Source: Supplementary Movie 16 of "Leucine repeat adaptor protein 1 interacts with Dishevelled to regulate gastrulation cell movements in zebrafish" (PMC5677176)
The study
The authors make zebrafish mutants lacking Lurap1, an adaptor protein, and test what it does, alongside Dishevelled and the kinase JNK, in the cell movements that narrow and lengthen the embryo during gastrulation.

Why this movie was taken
It belongs to a series filming single transplanted cells under different genotypes and injections. The movie carries no label; from the text and file order, this is a maternal-zygotic lurap1 mutant cell given a low dose (100 pg) of mRNA for dominant-negative JNK, which blocks JNK signalling. Labelled donor cells were transplanted at sphere stage into an unlabelled host of the same genotype and injection, then filmed live in the notochord at about 90% epiboly. Green: membrane GFP (cell outline and protrusions). Red/orange: Histone2B-RFP (nucleus). Single panel; anterior should be at the top, as in the rest of the series. Frames in this study were taken every 15 or 30 s for 15 or 30 min; which applies here is not stated. No clock or scale bar.

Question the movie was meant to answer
What are the shape, orientation and protrusions of a lurap1 mutant notochord cell when JNK activity is lowered, and do they change over time?

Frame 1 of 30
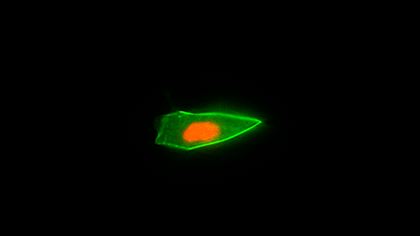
The labelled cell is a future notochord cell late in gastrulation, embedded among unlabelled mesoderm neighbours that share its genotype and injection. In normal zebrafish axial mesoderm, such cells elongate and align their bodies and protrusions across the body axis and push in between their anterior and posterior neighbours (PMC5882663), so the tissue narrows and lengthens. Non-canonical Wnt/planar cell polarity signalling through Dishevelled orients this behaviour, and JNK is one possible downstream effector. This cell lacks Lurap1 and carries a low dose of dominant-negative JNK, so the movie tests whether it keeps or regains polarity when JNK is dampened.

At the start the cell is clearly polarized: its membrane GFP outline is about 2.7 times longer than wide and, if anterior is up, within about 6 degrees of the mediolateral axis. Its two ends differ. One tapers to a sharp point, probably wedged between neighbours, with two very faint strands forking beyond it; these could be fine processes or membrane lying outside the focal plane. The other end is broad, with an uneven edge and faint membrane folds beyond the cell body, suggesting a lamella-like protrusion, and a dim, knob-ended thread rises anteriorly from its corner. The smooth long sides, meeting at angular corners, probably follow contacts with unseen neighbours. Histone2B-RFP fills a compact oval nucleus lying along the cell's long axis, with no condensed chromosomes, so the cell is in interphase. Whether either end is actively protruding cannot be judged from one frame.

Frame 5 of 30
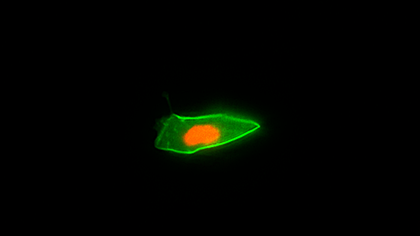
The cell holds its mediolateral elongation while reshaping membrane mainly at its broad end, so visible protrusive activity is biased to one pole. The faint ruffled fringe beyond this end changes outline from frame to frame, supporting a dynamic lamella, but it makes no clear net advance. The anterior corner of the same end is drawn outward, and the thread rising from it becomes sharper and brighter, still with its swollen end. It also becomes slightly longer, because its base moves posteriorly with the cell while its outer end moves less. That fits a retraction fibre still attached to a neighbour or matrix better than a filopodium growing at its tip, although the clearer appearance probably reflects a shift in focus. It points largely anteriorly, off the main cell axis.

The opposite tip stays narrow; the faint fork beyond it fades into haze, so it shows no protrusion that can be followed in this plane. The long sides bend slightly, probably as unseen neighbours push or pull on them. Cell and nucleus shift posteriorly together, which could be tissue movement or stage drift rather than migration.

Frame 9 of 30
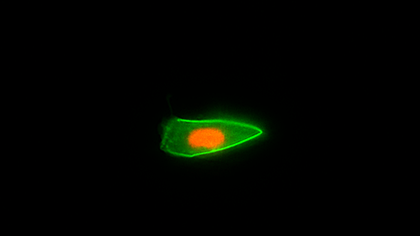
The cell keeps its mediolateral elongation and one-sided protrusive activity, and its body relaxes into a smoother wedge. Early in the interval the bends in both long sides largely even out, the pointed tip swings posteriorly, and the nucleus changes from a tilted bean to an oval along the cell axis; later changes are slower. Membrane and nucleus straightening together suggests that a local push or pull from unseen neighbours eased, leaving the cell slightly closer to the mediolateral axis.

The broad end still remodels without advancing. Its fairly straight membrane edge becomes crumpled and beaded, and its drawn-out anterior corner becomes blunter, consistent with ruffling and slight withdrawal, though a focal shift could contribute. The anterior thread dims and lengthens barely, again because its base recedes slightly faster than its outer end; this weakens the case for a growing filopodium and suits a passive fibre. The narrow tip still shows no protrusion. Cell and nucleus continue to drift posteriorly and toward the pointed side together, so migration is not shown.

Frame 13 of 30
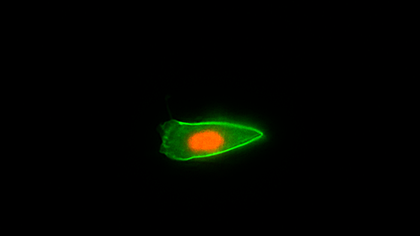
The cell stays a stable mediolateral wedge, and its broad end remains the main site of membrane remodelling. The ragged fringe there sharpens into two small flares at the anterior and posterior corners, flanking a beaded, slightly indented edge. This fits lamellar ruffling held back in the middle, perhaps by a neighbour, though better focus may contribute. The end still gains no clear ground.

The narrow tip is not wholly inactive: it carries a tiny spike along the cell axis that is clearest midway and gone by the end. This may be a brief filopodium-like probe, but it is too small and short-lived to establish bipolar protrusion. The anterior thread fades and then returns, so its dimming was probably a focal effect. Its outer end has hardly moved while its base has followed the cell posteriorly, so the thread is about a tenth longer: it is being drawn out as a fibre by the receding cell rather than growing at its tip.

The nucleus's posterior notch, always shallow, largely fills in, probably through slight deformation or rotation. Cell and nucleus keep shifting posteriorly together, so independent migration is still not shown.

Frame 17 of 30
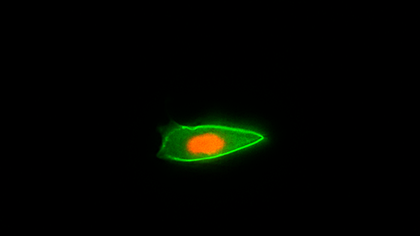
The cell keeps its mediolateral wedge and sharpens the polarity of its broad end, where the ragged lamella resolves into two pointed corners flanking an inward-curving edge. The posterior corner reaches a little farther outward early in the interval and then holds, while the opposite tip barely moves, so this is a slight lateral extension rather than drift. Such an arc would fit corners anchored to neighbours or matrix with contractile membrane between them, though adhesion and actomyosin are not labelled.

The anterior corner becomes a concave-sided peak at the thread's base and stays nearly in place as the adjacent long side shifts posteriorly, as if held there. The thread itself no longer runs straight: it bows away from the pointed end while its end-to-end length hardly changes. A fibre pulled tight should be straight unless something presses on it sideways, so this fits a slack fibre or one deflected by a neighbour, and tension in it is uncertain. It is very dim at the end, perhaps out of focus. A dent then appears in that long side, probably from a neighbour or uneven tension.

The narrow tip shows no clear protrusion. The nuclear notch returns on the posterior side, so its earlier loss was reversible deformation or a change in focal plane.

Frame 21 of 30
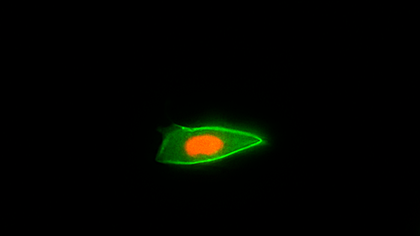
The cell keeps its mediolateral wedge while its broad end consolidates, most clearly at the posterior corner. The beaded, inward-curving edge loses its beads and straightens into a slanted border, mostly late in the interval, and the long posterior membrane now runs brightly out to the corner that was a faint flap. Probably the lamella has filled with cytoplasm and the edge has been pulled taut, though a focal change could also sharpen it. Any outward gain is slight, because the nucleus and narrow tip shift the same way, reversing the earlier drift toward the pointed side; the slow posterior drift continues.

The anterior peak lowers posteriorly, and the thin thread bows further, bulging sideways by about a quarter of its end-to-end length and becoming longer along its curve. It therefore looks slack or pushed aside rather than pulled tight. The dent beside it flattens and then returns in the same place, suggesting a lasting local constraint. The nuclear notch likewise vanishes, deepens and becomes shallow, fitting reversible deformation or focal change. Beyond the narrow tip, dim strands again fork out of the haze, as at the start. They may be fine processes or cell membrane lying above or below the focal plane, so activity looks one-sided here but a second, out-of-focus active end is not excluded.

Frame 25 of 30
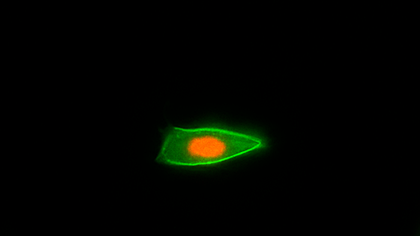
The cell holds its mediolateral wedge, and the previous interval's consolidation at the broad end proves reversible. The bright posterior membrane, which had reached the outer corner, soon stops short of it and leaves a faint flap beyond, while beads return along the slanted edge. The flap's tip stays nearly in place, so this fits a thin lamella remodelling around a held corner, probably by ruffling or local thinning, rather than steady advance. My earlier suggestion that the lamella had filled with cytoplasm now looks doubtful.

The sharp dent in the anterior long side opens into a shallow curve, suggesting that the local constraint eases. The nuclear notch persists, then disappears in the last step as the nucleus shifts slightly toward the narrow tip; softer membrane there suggests a focal change, so rotation or relaxation is not established. The anterior thread remains faint and bowed but stops lengthening, moving posteriorly with the cell. The two dim strands beyond the narrow tip persist without advancing, so visible activity stays mainly one-sided, and the slow posterior drift of the whole cell continues.

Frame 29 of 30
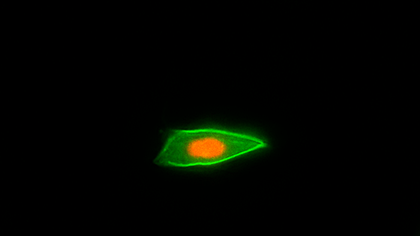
The cell lengthens slightly along its mediolateral axis, by about 2 to 5% depending on whether the faint flap is counted, with both ends moving away from a nearly stationary nucleus, which argues against simple drift. At the broad end, the posterior flap's tip creeps outward while the anterior corner lowers and fades, so the edge slants more steeply and remodelling concentrates at the posterior corner. At the narrow tip, the blunt vertex sharpens over the last two steps into a short, bright spike along the cell axis, emerging where the dim posterior strand had been. This may be a small protrusion or a tip pulled taut between neighbours. The anterior corner and its thread fade in these same steps, so a focal shift that brings the tip's membrane into view is equally possible; the spike nonetheless qualifies the picture of purely one-sided activity.

A shallow dent appears in the posterior long side beneath the nucleus as a faint nuclear notch seems to return beside it, suggesting a shared local push, although the notch has also come and gone alone.

Across the movie, this cell stays mediolaterally elongated with mainly one-sided protrusive activity; without a control, that cannot be credited to lowered JNK.

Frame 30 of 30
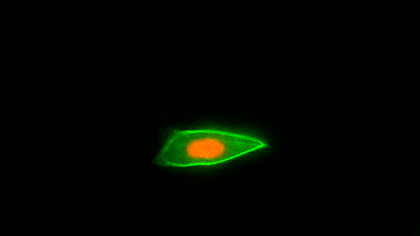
The cell barely changes in this last step and ends the movie as a mediolaterally elongated wedge. The short spike at the narrow tip stays in place without lengthening, so it outlasts a single frame. That fits a small protrusion or a tip held taut between neighbours, but does not establish a second active pole.

At the broad end the posterior flap keeps its position while the bright posterior membrane runs slightly farther into it and the anterior corner softens, which is within the reversible remodelling seen before. The nucleus shifts slightly toward the broad end while the narrow tip holds still, so it probably moves a little within the cell. Its posterior notch nearly flattens although the dent in the neighbouring membrane remains, which weakens my suggestion that one local push caused both.

The cell therefore keeps its orientation to the end, with protrusive activity mainly at one pole; how far lowered JNK contributes needs the comparison movies.

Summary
In zebrafish axial mesoderm, planar cell polarity signalling through Dishevelled, with JNK as one possible effector, normally aligns cells across the body axis. They then intercalate between neighbours, narrowing and lengthening the tissue. This *lurap1* mutant notochord cell with dampened JNK stays a mediolateral wedge throughout, in interphase. It is about 2.7 times longer than wide at frame 1, about 2.6 at frames 9–13 and about 2.7 again at frame 30, so its elongation does not change overall. If frames are 30 s apart, the movie lasts about 15 min, but the interval is not stated.

The cell remodels mainly its broad end. Its edge beads and crumples (frames 5–13), curves inward between two held corners (17), straightens (21), then partly reverts (25). The posterior corner creeps outward late (25–29). The narrow tip is mostly quiet, with a brief spike (frames 10–12), another short one at 29–30, and dim forked strands beyond it near the start and in the second half that may lie out of focus. The cell shifts posteriorly by a little under half its width, and its axis stays about 5–8 degrees from mediolateral with no net rotation. Tissue movement or stage drift could explain the shift.

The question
The movie answers the descriptive question partly. The cell is an elongated wedge, mediolaterally oriented if anterior is up, with visible protrusive activity largely confined to one pole. Orientation and elongation persist (frames 1, 9, 17, 25, 30). Protrusions change repeatedly but reversibly, with only slight late lengthening (frames 25–30). The tip spike at frames 29–30 hints at activity at the second pole without establishing it, since focus may contribute.

Measured the same way, the wild-type cell of Supplementary Movie 7 goes from about 2.7 to 3.2 times longer than wide, whereas the two *lurap1* mutant cells of Supplementary Movie 8 are only about 1.2–1.9 and extend long filopodia in many directions. This cell's shape is therefore much closer to wild type than to the uninjected mutant, as expected if lowering JNK restores polarity. One cell cannot show that: mutant cells may vary, and position in the notochord also matters. Many cells per condition are needed, with confirmation of genotype, orientation and frame interval.

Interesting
1. The cell's two ends behave differently throughout. It might be monopolar, one end might be quietened by a notochord boundary or a tight contact, or that end's processes might lie outside the focal plane. In zebrafish mutants of the polarity gene *knypek*, late-gastrula cells nearest the notochord boundary still align mediolaterally (PMC5882663), so a boundary cue could also help explain this cell's alignment. I am confident of the asymmetry in this plane, but not of its cause. Labelling all membranes and the notochord boundary in z-stacks, across many cells, would test this.

2. A thin, knob-ended anterior thread is present from frame 1 and becomes about a third longer between frames 5 and 20, as its base recedes with the cell faster than its outer end. From about frame 14 it bows, bulging sideways by up to a quarter of its end-to-end length, although its base forms a pulled-looking peak (frames 16–18). It is probably a retraction fibre drawn out by the moving cell, then slackened or pushed aside. I have moderate confidence that it is passive; the bowing argues against simple tension. Actin and neighbour labels would identify it, and recoil after laser cutting would test tension.

3. The nucleus repeatedly gains and loses a shallow posterior notch (clear at frames 19–24, gone at frame 25). This could reflect forces from the cytoskeleton or neighbours, although the notch is near the limit of resolution and focal shifts remain plausible, so my confidence is low. Rapid z-stacks with nuclear-envelope, actin and microtubule labels would separate these, followed by mild myosin or microtubule inhibition.

